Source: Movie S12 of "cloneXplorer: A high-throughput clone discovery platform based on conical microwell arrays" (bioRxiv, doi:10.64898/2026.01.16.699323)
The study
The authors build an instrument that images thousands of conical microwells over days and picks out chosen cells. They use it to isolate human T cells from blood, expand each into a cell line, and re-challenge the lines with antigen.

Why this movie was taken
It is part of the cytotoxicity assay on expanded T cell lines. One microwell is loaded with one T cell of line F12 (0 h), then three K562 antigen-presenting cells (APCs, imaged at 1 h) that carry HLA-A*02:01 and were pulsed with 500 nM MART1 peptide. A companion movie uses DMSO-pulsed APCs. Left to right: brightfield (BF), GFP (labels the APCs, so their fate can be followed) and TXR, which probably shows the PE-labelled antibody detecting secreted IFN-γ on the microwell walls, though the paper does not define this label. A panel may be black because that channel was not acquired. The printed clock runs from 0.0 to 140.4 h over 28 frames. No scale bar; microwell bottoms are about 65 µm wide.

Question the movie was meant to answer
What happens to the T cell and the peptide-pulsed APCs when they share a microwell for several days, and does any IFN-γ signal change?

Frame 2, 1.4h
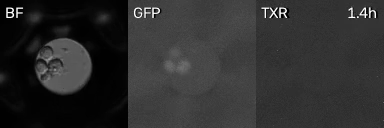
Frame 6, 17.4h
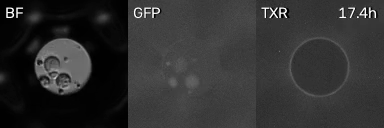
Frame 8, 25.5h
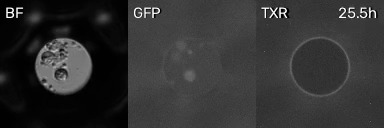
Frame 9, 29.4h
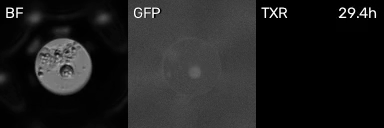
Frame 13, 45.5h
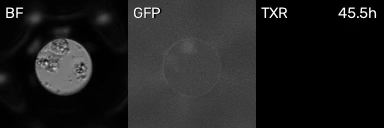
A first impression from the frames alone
One target regains a smooth, round outline after the early attack phase, holds its GFP for about a day, then swells. Seen: all APC outlines are ragged at 9.4 h. Two APCs then fragment, but one is round and compact at 25.5-29.4 h with its GFP kept. It enlarges slowly from about 29 h, is touched by a probable T cell at 37.5 h, and is swollen and dim by 45.5 h. Known: sublethal cytotoxic hits can be repaired in other tumour targets, or can add up to death. Inference: this APC may have survived a first hit by membrane repair and then died from a late failure or a second hit. Enlargement before the visible contact argues that 37.5 h is not simply the start of its death. Caveat: identities between 9.4 and 21.4 h are not continuously tracked, so this cell may never have been the one that blebbed.

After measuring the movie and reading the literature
Last target swells slowly before losing its GFP
In one microwell with one killer T cell, one of three target cells stayed round for a day, swelled slowly while keeping most of its green protein, and lost it only around 70 hours; the movie cannot tell whether this was one slow death or damage that was survived and then followed by a second attack.

Limits first. This is one target of three, in one well, imaged about every 4-6 h without death or membrane reporters. Whether the cell was hit, repaired itself, or was hit twice cannot be tested here, and one new measurement goes against my first reading: its swelling speeds up close to the T-cell contact.

What is seen. Three GFP-labelled K562 targets share a well with an antigen-specific T cell. One dim and two bright APCs can be partly followed by brightness. The last survivor most likely was the large bright cell that is ragged at 13.4 h and round at 17.4 h; the link to 21.4 h is inferred. It is compact and coarsely textured at 21-25 h, then its radius grows from 5.4 px at 25.5 h to 6.1 at 37.5 h and 9.1 at 61.5 h. Summed GFP falls only 13-21% over that time, so the dimming is mostly dilution. GFP is still there at 67.5 h and gone at 73.5 h, where an added synthetic disc would have been detected. Thus the first reader's description is right in outline, but GFP is held for about two days rather than one. A second, dim remnant keeps 70% of its GFP from 25.5 to 49.5 h and loses it by 55.5 h, without clear swelling.

What it means. Enlargement starts before the GFP-negative neighbour is seen at 37.5 h, as the first reader said. But a line with a break fits much better than one slope, with the break best placed at 41.5 h (0.035, then 0.079 doublings of r^3 per hour), and the outline is crisp until 37.5 h. A second hit is therefore not excluded. Nor is compactness proof of death: DMSO bodies can be as small. Against healthy recovery, the cell neither divides nor gains GFP, whereas the DMSO well's GFP rises 2.5-fold by 49.5 h. Angular outlines also occur in unattacked K562, so raggedness does not report a perforin hit.

I favour one slow death ending in secondary necrosis (about 0.5), over a second hit after survival (0.25) or a living arrested cell killed late (0.20). The sequence of volume increase and sudden GFP drop is published for human CTL targets within 8 h; only the long duration is left as new, in one cell. The paper shows this well in Fig. 6j and scores GFP extinction in Fig. 6i, but not the course. For this well, GFP extinction is a late marker.

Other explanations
(a) Early sublethal damage, survival, then a second hit or late failure near 37.5-41.5 h (first reader): 0.25. For: acceleration best placed at 41.5 h, crisp outline until 37.5 h; radius in the live range before. Against: enlargement under way before; no division or GFP gain. Membrane repair itself is untested, and angular outlines occur in DMSO and untreated K562, so raggedness does not show a hit.
(b) Living but growth-arrested target, first lethally hit near 37.5 h or never hit earlier: 0.20. For: r^3 doubling about 26 h before 37.5 h resembles growth; IFN-g ring present. Against: GFP falls; coarse texture by 21-25 h; probable raggedness at 13.4 h.
(c) Defocus, bleaching or scaling artefact: 0.05. Against: brightfield body enlarges too, well edge stays about equally sharp, summed GFP largely kept, loss is abrupt and passes an injection test.

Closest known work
Nearest: PMC9043813 (opened in passages): human CTL on NALM6; secondary necrosis is a sudden GFP drop with volume increase, after a timed apoptotic latency. Same: order of compact/apoptotic phase, volume increase, abrupt GFP loss. Differs: caspase reporter, 5-min imaging, 8 h. New here: only the duration, swelling over about 36 h with most GFP kept, in one K562.
PMC8410835 (opened in passages): additive cytotoxicity; sublethal damage in melanoma, damage half-life about 57 min in B16F10; killing of B lymphoma binary. Same: survival then further hit. Differs: reporters, many CTLs, solid tumour. Hits 28 h apart would not add by that estimate, but K562 was not tested in the passages read.
PMC4820656 (opened in passages): single NK cells kill several K562 in microwells in 12 h; no such course in passages read.
Search results only, not opened: PMC5216131, PMC13396504, PMC9288431, PMC11956947.

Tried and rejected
Ray-based outline raggedness failed its check: it scored the round cell at 25.5 h (0.26) above the ragged one at 13.4 h (0.13), so raggedness is by eye only. Free multi-blob fits gave spurious background blobs, replaced by local fits and apertures. At 21.4 h neighbours inflate the aperture (4186-4811), so trends start at 25.5 h. The brightfield texture profile gave no clean radius, especially at the wall. Some DMSO fits merge touching cells: 3 of 38 bodies over 8 px, so well totals were used. My first draft's claim that the contact did not matter was withdrawn after the breakpoint test.

